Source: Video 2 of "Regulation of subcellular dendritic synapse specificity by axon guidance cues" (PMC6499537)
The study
The authors ask what determines which part of the A08a interneuron in the larval ventral nerve cord receives synapses from the dbd sensory neuron. They use light and electron microscopy, genetic manipulation of dbd, and optogenetics with calcium imaging.

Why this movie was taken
It is the wild-type (UAS-lacZ) control for the optogenetic test. Isolated third-instar CNS (about 72 h after larval hatching) is imaged by confocal. dbd-Gal4 drives the red-light-gated channel CsChrimson, also in some ventral off-target neurons; A08a expresses GCaMP6m (greyscale, brighter when calcium rises). A08a axon terminals are shown, anterior to the left. Top: larva fed all-trans retinal (ATR), the cofactor Chrimson needs. Bottom: larva without ATR. 'ON' marks the 561 nm stimulus (about 450-500 ms). Acquired at 4 frames/s, shown at 0.5x speed; the file has repeated frames. Scale bar 20 µm.

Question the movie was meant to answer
Does calcium in A08a axon terminals change when the 561 nm light is given, and does this differ with and without ATR?

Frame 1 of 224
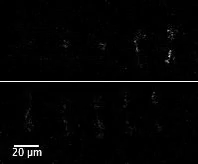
The A08a interneurons repeat segment by segment along the larval nerve cord, and their axon terminals appear here as a row of speckled clusters, about five per preparation. The dbd neuron, a stretch-sensitive proprioceptor in the body wall, sends its axon into the cord and synapses onto A08a's medial dendrite (PMC9728994). Since dbd is cholinergic (PMC9728994), its activity should depolarise A08a. Depolarisation that reaches the terminals, as spikes or by passive spread, should open voltage-gated calcium channels, which GCaMP6m reports. In this isolated CNS dbd has lost its body-wall input, so light must replace stretch by opening CsChrimson in the remaining dbd axons. Only the ATR-fed larva should have functional channel; the unfed one tests for responses to light itself. Because the driver also labels other ventral neurons, a response need not come from dbd alone.

No stimulus is marked yet, and the terminals sit at low calcium, with dim, patchy GCaMP in both animals. In the ATR-fed larva the two most posterior segments are brighter than the anterior ones. This could be spontaneous activity, since isolated cords are known to generate motor rhythms, or simply uneven expression or focal depth; one frame cannot separate these. Each segment's change from its own baseline will therefore matter more than its absolute brightness.

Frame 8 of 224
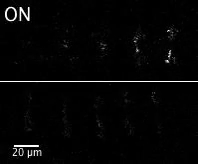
The 561 nm light has just come on, and the A08a terminals of the ATR-fed larva are gaining calcium, though the light may not be the cause. GCaMP6m climbs weakly before the ON mark and further at it: since the first frame the middle segment and the beaded axon of the next segment posteriorly have gained more than half, the most posterior terminals about a third, and the second segment about a fifth. Without ATR the terminals stay at their dim baseline.

A gain shared by several segments and confined to the ATR-fed larva suggests weak Chrimson drive. The light used to excite GCaMP is one candidate, because red-shifted channels also respond to blue light, and 470 nm light drives spikes through Chrimson-type channels (PMC12074635). The first foot of the 561 nm response, or a small change in network activity, would look similar.

A full response this early is not expected. CsChrimson opens within milliseconds, but dbd must then release transmitter, A08a must depolarise, and GCaMP6m typically needs a hundred milliseconds or more to brighten; sampling every 250 ms could catch only the start of that rise. No activity wave has passed along either cord, though the baseline is short.

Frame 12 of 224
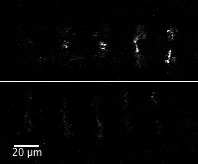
A08a terminals in the ATR-fed larva now take up calcium strongly, as expected if CsChrimson-driven dbd neurons are exciting A08a. Within one acquired frame of the ON mark, GCaMP6m rises about 2.5-fold in the middle segment and nearly doubles in the second segment and along the beaded axon of the second segment from the posterior end. There, separate puncta merge into a continuous bright stretch with a fuller arbor around it. The most posterior segment gains less, about a quarter to a third, and the most anterior brightens faintly. Without ATR the terminals do not change beyond their flicker, which argues against a response to the light itself.

The ON mark has gone but the signal persists. Calcium clears from terminals gradually and GCaMP6m releases it slowly, so a brief excitation could outlast the light; continued activity is also possible. All the responding segments step up within the same frame, which fits shared drive better than a travelling motor wave that reaches each segment in turn. The terminals had already been climbing before and at the mark, but this step is far larger. The off-target neurons could contribute.

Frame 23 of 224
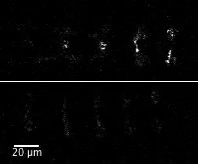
The A08a terminals in the ATR-fed larva hold their evoked calcium as a plateau, with no further rise and almost no recovery. Over these three acquired frames, about 0.75 s, GCaMP6m stays close to its peak in the second segment, the middle segment and the beaded axon behind it. Only the lower terminals of the most posterior segment have begun to dim, by about a tenth. Without ATR the terminals keep to their dim level; the second segment fills in slightly, but gradually and without a step at the light.

The plateau fits residual terminal calcium and slow GCaMP6m unbinding after the light. At the larval neuromuscular junction, too, GCaMP mainly follows residual calcium and misses the fast influx (PMC5818553). Continued A08a activity or lingering dbd transmitter release could also sustain it. In the middle three segments most of this brightness was absent before stimulation, so it is largely evoked. The most posterior terminals were bright already, and there resting fluorescence makes up more of the signal.

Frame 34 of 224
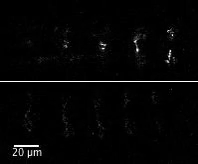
The A08a terminals in the ATR-fed larva are slowly starting to lose the calcium gained at the first pulse, with no sign of a new burst of activity. Over about 0.75 s GCaMP6m falls by some 5-15% in the second segment, the middle segment, the arbors around the beaded axon and the most posterior terminals, while the beads on that axon hold. A fall shared by several segments fits A08a clearing calcium by pumping and buffering while GCaMP6m slowly unbinds it, although each single drop is close to the frame-to-frame flicker.

The middle three segments remain at around twice their brightness before the light or more, so their steadiness does not mean that they are at rest. Slow clearance, slow sensor unbinding and weak continuing activity could all keep them high. Without ATR the terminals stay dim, apart from a slow filling of the second segment that has no step at the light, and no wave travels along either cord.

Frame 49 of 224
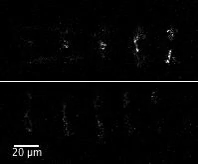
The A08a terminals in the ATR-fed larva are now clearly recovering from the first pulse, with no new calcium rise and no activity wave along either cord. Over about one second GCaMP6m falls by roughly a fifth both in the middle segment's puncta and along the beaded axon of the next segment posteriorly. The second segment and the lower arbor change little, and the most posterior terminals hold.

The fall continues the decline of the last note and fits A08a pumping out an evoked load while GCaMP6m unbinds. Recovery is far from complete almost three seconds after the light: the middle segment has lost less than half of what it gained and stays well above its level before the light. Lingering calcium, weak tonic firing, or weak Chrimson activation by the imaging light could hold it up. Without ATR, the terminals stay dim, with the second segment still a little fuller than at the start; this slow change in one segment does not resemble the step seen with ATR.

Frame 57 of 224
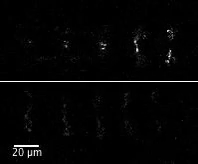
The A08a terminals show no coordinated calcium change over this half second, and those of the ATR-fed larva remain loaded above their level before the light. The beads on the axon stretch in the second segment from the posterior end look marginally brighter, while the second segment's puncta and the lower terminal of the most posterior segment dim a little. These small, opposite shifts are no larger than the flicker between neighbouring frames, and shared dbd drive would be expected to move the segments together.

The same bright spots keep their places. They are probably axonal swellings, where more cytoplasm holds more GCaMP, so they appear bright both at rest and while calcium is raised; their position alone cannot tell these states apart. Without ATR, the faint arbors shift just as randomly. Neither cord shows a motor wave, so A08a is receiving little patterned input that these terminals report, and a synchronous rise at the next pulse should stand out.

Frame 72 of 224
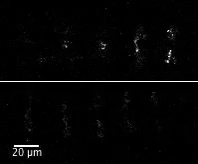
The A08a terminals in the ATR-fed larva continue their slow recovery, with no stimulus marked and no segment showing a calcium rise. Over about a second GCaMP6m falls by nearly a quarter along the beaded axon of the second segment from the posterior end and by about a tenth in the middle segment, and the arbor above the axon fades with them. The faint spot in the most anterior segment sinks toward background. The second segment and the most posterior terminals hold, so recovery is uneven between segments.

The slight brightening of those axon beads in my last note has not lasted, so it was probably flicker on a falling signal. Continued clearance of the evoked calcium explains the fall best. Mild bleaching or a focus shift could add to it, but both would have to spare the bright posterior terminals. The arbors without ATR also look marginally fainter. With no wave in either cord, A08a shows no strong spontaneous drive here.

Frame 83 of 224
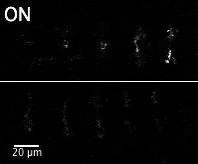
The second light pulse has just begun, and the A08a terminals in the ATR-fed larva have not yet taken up calcium detectably. The lower terminal of the most posterior segment is a little more continuous, but it had already changed before the ON mark, so the light cannot be the cause. The middle segment is still easing down, the beaded axon and the second segment hold, and the faint signal in the most anterior segment is no stronger than earlier flicker. Without ATR the terminals stay dim.

The first light onset came during a climb; here there is none, so any step that follows should be easier to read. The delay probably lies in the relay from dbd release to A08a depolarisation, plus GCaMP6m's slow rise. The middle three segments meet this pulse above the level they had before the first one, so some calcium from that pulse, or drive from the imaging light, probably remains, and the proportional gain may look smaller. A rise shared across segments soon after this pulse would support my reading of the first response; continued flatness would weaken it.

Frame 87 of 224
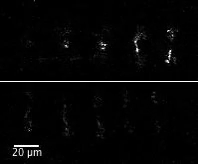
A08a terminals in the ATR-fed larva have taken up calcium again just after the second pulse, and this repeat supports my reading of the first response. Within one acquired frame GCaMP6m brightens together in the middle three segments: by about 80% in the third segment from the anterior end, 60% along the beaded axon of the next segment posteriorly, and 40% in the second segment, while the fine arbor around that axon fills in. A faint arbor may also emerge in the most anterior segment, though it is near background. The most posterior terminals gain only about a tenth. Too few of their bright spots reach the display ceiling to explain this, so their smaller gain may reflect weaker drive or a higher starting level.

Rises in several segments within the same frame, twice following light, fit CsChrimson-driven excitation better than a spontaneous wave. Probably dbd transmitter release depolarises A08a and calcium enters at the terminals, although off-target neurons could contribute. Without ATR, some axons look more continuous, but the overall change is no larger than other frame-to-frame flicker, so light alone produces no comparable rise.

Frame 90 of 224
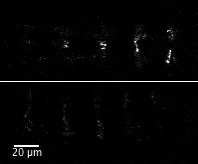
The A08a terminals in the ATR-fed larva have reached the top of the second response and hold there as a short plateau. In this single acquired frame GCaMP6m edges up in the second and third segments from the anterior end, where it stands at or near its maximum. The beaded axon of the next segment posteriorly dips slightly, with its arbor still full, and the lower terminals of the most posterior segment lose their small gain. Each of these changes is close to the flicker. The faint arbor I suggested in the most anterior segment shows no clear change and stays near background.

With the ON mark gone, Chrimson should be closing and dbd drive ending. Terminal calcium then probably falls by pumping and buffering, masked at first by slow GCaMP6m unbinding; brief residual A08a activity would look the same over so few samples. Without ATR, the axons stay dim and their grains only rearrange, so there is still no delayed response to light alone.

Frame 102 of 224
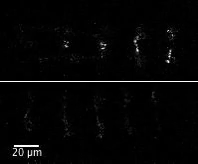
The A08a terminals in the ATR-fed larva are now clearing the calcium gained after the second pulse. Over about 0.75 s GCaMP6m falls by about a fifth in the middle segment, where the haze around the puncta fades too. It falls by about an eighth in the second segment and along the beaded axon of the second segment from the posterior end, whose upper arbor thins. The most posterior terminals also drop by about a sixth, and their lower streak separates into beads.

Several segments falling together after the light, with no rebound, fits dbd drive having ended, so that pumps and buffers lower calcium while GCaMP6m lags. The thin arbor above the axon falls about as far as the beads and puncta, so small branches do not obviously recover first. What remains is still well above the level just before the pulse in the middle segments, and so is partly evoked calcium.

Without ATR, faint grains rearrange along the axons with no sustained rise, so these terminals still show no delayed response to light.

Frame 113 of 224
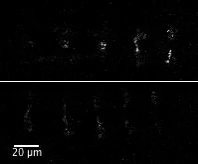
The A08a terminals in the ATR-fed larva continue settling toward rest after the second pulse, with no new calcium rise. Over about 0.75 s GCaMP6m falls by about a sixth in the second segment, the middle segment and along the beaded axon of the second segment from the posterior end, where the upper bead dims and the arbor below fades. The most posterior terminals fall too, by about a tenth or slightly more, and are now dimmer than just before the pulse.

With the light off and no rebound, this fits dbd drive having ended and A08a clearing the remaining calcium. Because the posterior terminals undershoot their earlier level, either they had still been holding calcium from the first pulse, or mild bleaching or a focus shift contributes there. The arbor above the beaded axon fills briefly and then ends fainter, so it is too noisy to show whether thin branches clear first.

Without ATR, the terminals remain dim with only shifting grains. No wave crosses either cord, so spontaneous motor activity still does not explain the light-timed rises.

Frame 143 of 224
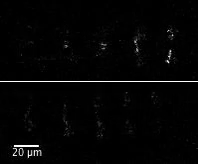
The A08a terminals in the ATR-fed larva have returned to about their level before the second pulse, with no stimulus marked and no new calcium rise. Over some two seconds GCaMP6m falls by about a quarter in the second segment, which shrinks to two puncta with little haze, by about a fifth in the middle segment, and by about a tenth along the beaded axon in the next segment posteriorly. The arbor above that axon fades as well. The most posterior terminals are level, having already dimmed.

The segments that brightened most with the light are the ones still easing down. This fits a large evoked calcium load being pumped out over a few seconds, as after the first pulse. The middle segments remain brighter than in the first frame, so they are back at their raised level between pulses and not at their starting level. The late loss is slow enough that mild bleaching or focus drift could account for part of it. Without ATR, the faint arbors only flicker. Neither cord shows a wave, so both are again quiet enough to test another pulse.

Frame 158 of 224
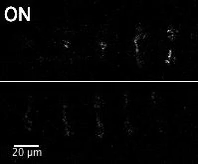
The third light pulse has just begun, and the A08a terminals in the ATR-fed larva show no shared response yet. The second segment's puncta sharpen and gain a few grains, and the arbor around the beaded axon of the second segment from the posterior end fills out slightly, but GCaMP6m on the beads of that axon and in the middle segment is lower than at the last note, and the most posterior terminals are unchanged. Such mixed, small shifts are not a calcium rise common to A08a.

The middle segment was still easing down just before the pulse, without a wave, so the terminals meet it near the bottom of their recovery. As at the second pulse, the marked frame itself brings no gain. The same lag explains this: dbd must release transmitter and A08a must depolarise before GCaMP6m can brighten. Without ATR, the terminals stay dim. If the earlier rises were driven by Chrimson, the middle three segments should brighten together next, and only in the ATR-fed larva.

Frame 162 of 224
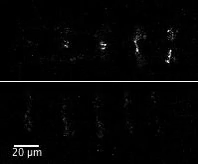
A08a terminals in the ATR-fed larva take up calcium again just after the third pulse, as predicted. Within one acquired frame GCaMP6m nearly doubles in the middle segment, where the puncta intensify into two short bright stretches. In the next segment posteriorly it rises by about 70%, as the beads fuse into a continuous bright axon and the arbor above fills in. The second segment responds less, by about a fifth, with faint specks above its puncta. The most posterior terminals also gain about a quarter, and their lower streak becomes more continuous. The most anterior segment stays near background.

Three light-timed rises, each a single step shared by several segments, make coincidental spontaneous activity unlikely. CsChrimson-driven transmitter release, from dbd and possibly off-target neurons, is probably depolarising A08a so that calcium enters at its terminals. The posterior terminals have fluctuated without light, but this gain arrives together with the others and is probably part of the response.

Without ATR, grains rearrange with no brightening beyond flicker, again arguing against an effect of light alone.

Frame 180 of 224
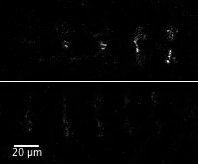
The A08a terminals in the ATR-fed larva reach the top of the third response and then clear calcium clearly within the interval. GCaMP6m edges up for one more acquired frame in the middle three segments. By the end, just over a second after the step, the middle segment has lost more than a quarter of its peak and the second segment about a fifth. The beaded axon behind the middle segment has lost about a sixth, with dimming between its beads. The arbors around that axon fluctuate around a smaller fall.

With the light off and no rebound, this fits dbd drive having ended, with pumps and buffers lowering calcium while GCaMP6m lags. The middle segment's peak matches those of the first two pulses, so repeating the light every five seconds has not obviously weakened the response. The most posterior segment's lower terminal separates from a streak into beads and falls about a tenth, as it did at a similar delay after the second pulse, so it probably shares a smaller evoked load.

Without ATR, one axon looks briefly more continuous while others fade, so there is still no coordinated delayed response to light alone.

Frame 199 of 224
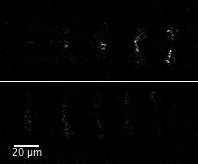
The A08a terminals in the ATR-fed larva keep settling toward rest after the third pulse, with no new calcium rise. In the middle segment the two bright stretches shrink back into separate puncta, dipping, partly recovering and ending about a fifth dimmer. GCaMP6m falls by about a fifth along the beaded axon in the next segment posteriorly, and by about a quarter in the second segment and in the arbor above that axon. The most posterior terminals also dim, by nearly a fifth.

All four of these segments rose after the light, and all now fall together. This fits A08a pumping out the evoked calcium load once dbd drive has ended. Because the bright posterior terminals end slightly below their level before this pulse, mild bleaching or a small focus shift may add to the fall there and cannot be excluded elsewhere. Even so, the middle segments fall far more than bleaching alone did between frames earlier in the recovery, when terminals held or rose.

Without ATR, the axons fade and refill at random, and no wave crosses either cord.

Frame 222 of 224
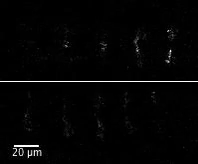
The A08a terminals in the ATR-fed larva have returned close to their level before the third pulse, with no rebound and no new calcium rise. The middle segment's GCaMP6m falls by more than a quarter further, and on the beaded axon in the next segment posteriorly the two beads lose about a tenth. The second segment's puncta and the most posterior terminals hold. This fits A08a having pumped out most of the evoked load, though mild bleaching or focus drift could add to so slow a loss.

Across the movie, these terminals gained calcium after each of three pulses, roughly 1.5- to 3-fold in the middle three segments and less elsewhere. This fits CsChrimson-driven dbd input exciting A08a, with off-target neurons possibly contributing. Without ATR, the terminals again only flicker, so no light-locked response of comparable size appeared. However, their dim baseline could hide one of a few per cent, and one animal per condition cannot show how consistent the difference is.

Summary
The dbd proprioceptor synapses onto A08a dendrites. In these isolated cords, light opens CsChrimson in place of stretch. Cholinergic dbd output (PMC9728994) should depolarise A08a and admit calcium at its terminals, which GCaMP6m reports. The file repeats each of 60 acquired frames three or four times, so at 4 frames/s it spans about 15 s, with pulses about 5 s apart.

Pulses were marked from frames 8, 83 and 158. In the ATR-fed larva, calcium stepped up by the next acquired frame (12, 87, 162), together in the middle three segments. It held near its peak for up to about 0.75 s and then fell over several seconds; half the middle segment's gain was gone after about 2 s for the second and third pulses and about 4 s for the first. The lag fits synaptic relay plus sensor delay, and the slow fall fits calcium clearance plus GCaMP6m unbinding.

Recovery was incomplete: the middle segment was still about twice its frame 1 brightness when the second and third pulses began. Without ATR, the terminals flickered, and one segment filled and faded slowly, without a comparable light-locked step. No activity wave crossed either cord.

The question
Yes, A08a terminal calcium rises after the 561 nm light in the ATR-fed larva, with no comparable rise without ATR. Comparing about 0.75 s before and after, displayed brightness rose 184, 68 and 97% in the middle segment, about 50-120% in the segments on either side (puncta and axon beads), and 6-38% in the most posterior. Without ATR the average change was about 6%, at the edge of what flicker gives. The later, smaller percentages start from a raised baseline; the middle segment's peaks were similar.

The direction and ATR dependence are clear in this pair. The dim terminals without ATR could hide a response of a few per cent, display scaling may distort percentages, and only one animal per condition is shown. Off-target neurons mean the movie cannot assign the response to dbd alone. Nor does it show spikes: companion recordings used TTX to abolish A08a's spontaneous rhythm, and whether TTX was present here is not stated.

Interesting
1. The middle three A08a segments respond most; the most posterior gains less, and the most anterior brightens faintly after the first pulse and not clearly after the third. Dbd input or A08a excitability might differ by segment, but focus or expression could explain it. Display saturation touches only a few spots, so it is a minor factor. Confidence is low to moderate. Volumetric ΔF/F with a calcium-independent marker would test it.

2. ATR-fed terminals brightened somewhat before and at the first ON mark (frames 1-8) and never fell back to their frame 1 level. The second and third marked frames brought no such gain, so the early climb is probably not caused by the pulse. Blue light also activates red-shifted channels (PMC12074635), so the imaging light may weakly drive Chrimson; slow clearance could add to the raised baseline. A similar early climb appears with ATR, and not without it, in the companion unc-5 recording. Confidence is moderate. A no-pulse ATR control would test it.

3. A faint longitudinal process beside the anterior segments of the ATR-fed larva brightens after the pulses, by roughly 20-80%, and fades between them. It might be an intersegmental A08a branch or another labelled neuron driven by the same light. Its timing argues against a focus change, but the signal is near background, so confidence is low to moderate. Single-cell labelling would identify it.

4. The light-evoked rise reaches the segments within one frame, whereas in the companion recording without TTX A08a activity passes along the cord segment after segment. That separates the evoked rise from the spontaneous rhythm. The absence of waves here could mean TTX or merely a short recording. Confidence is moderate.

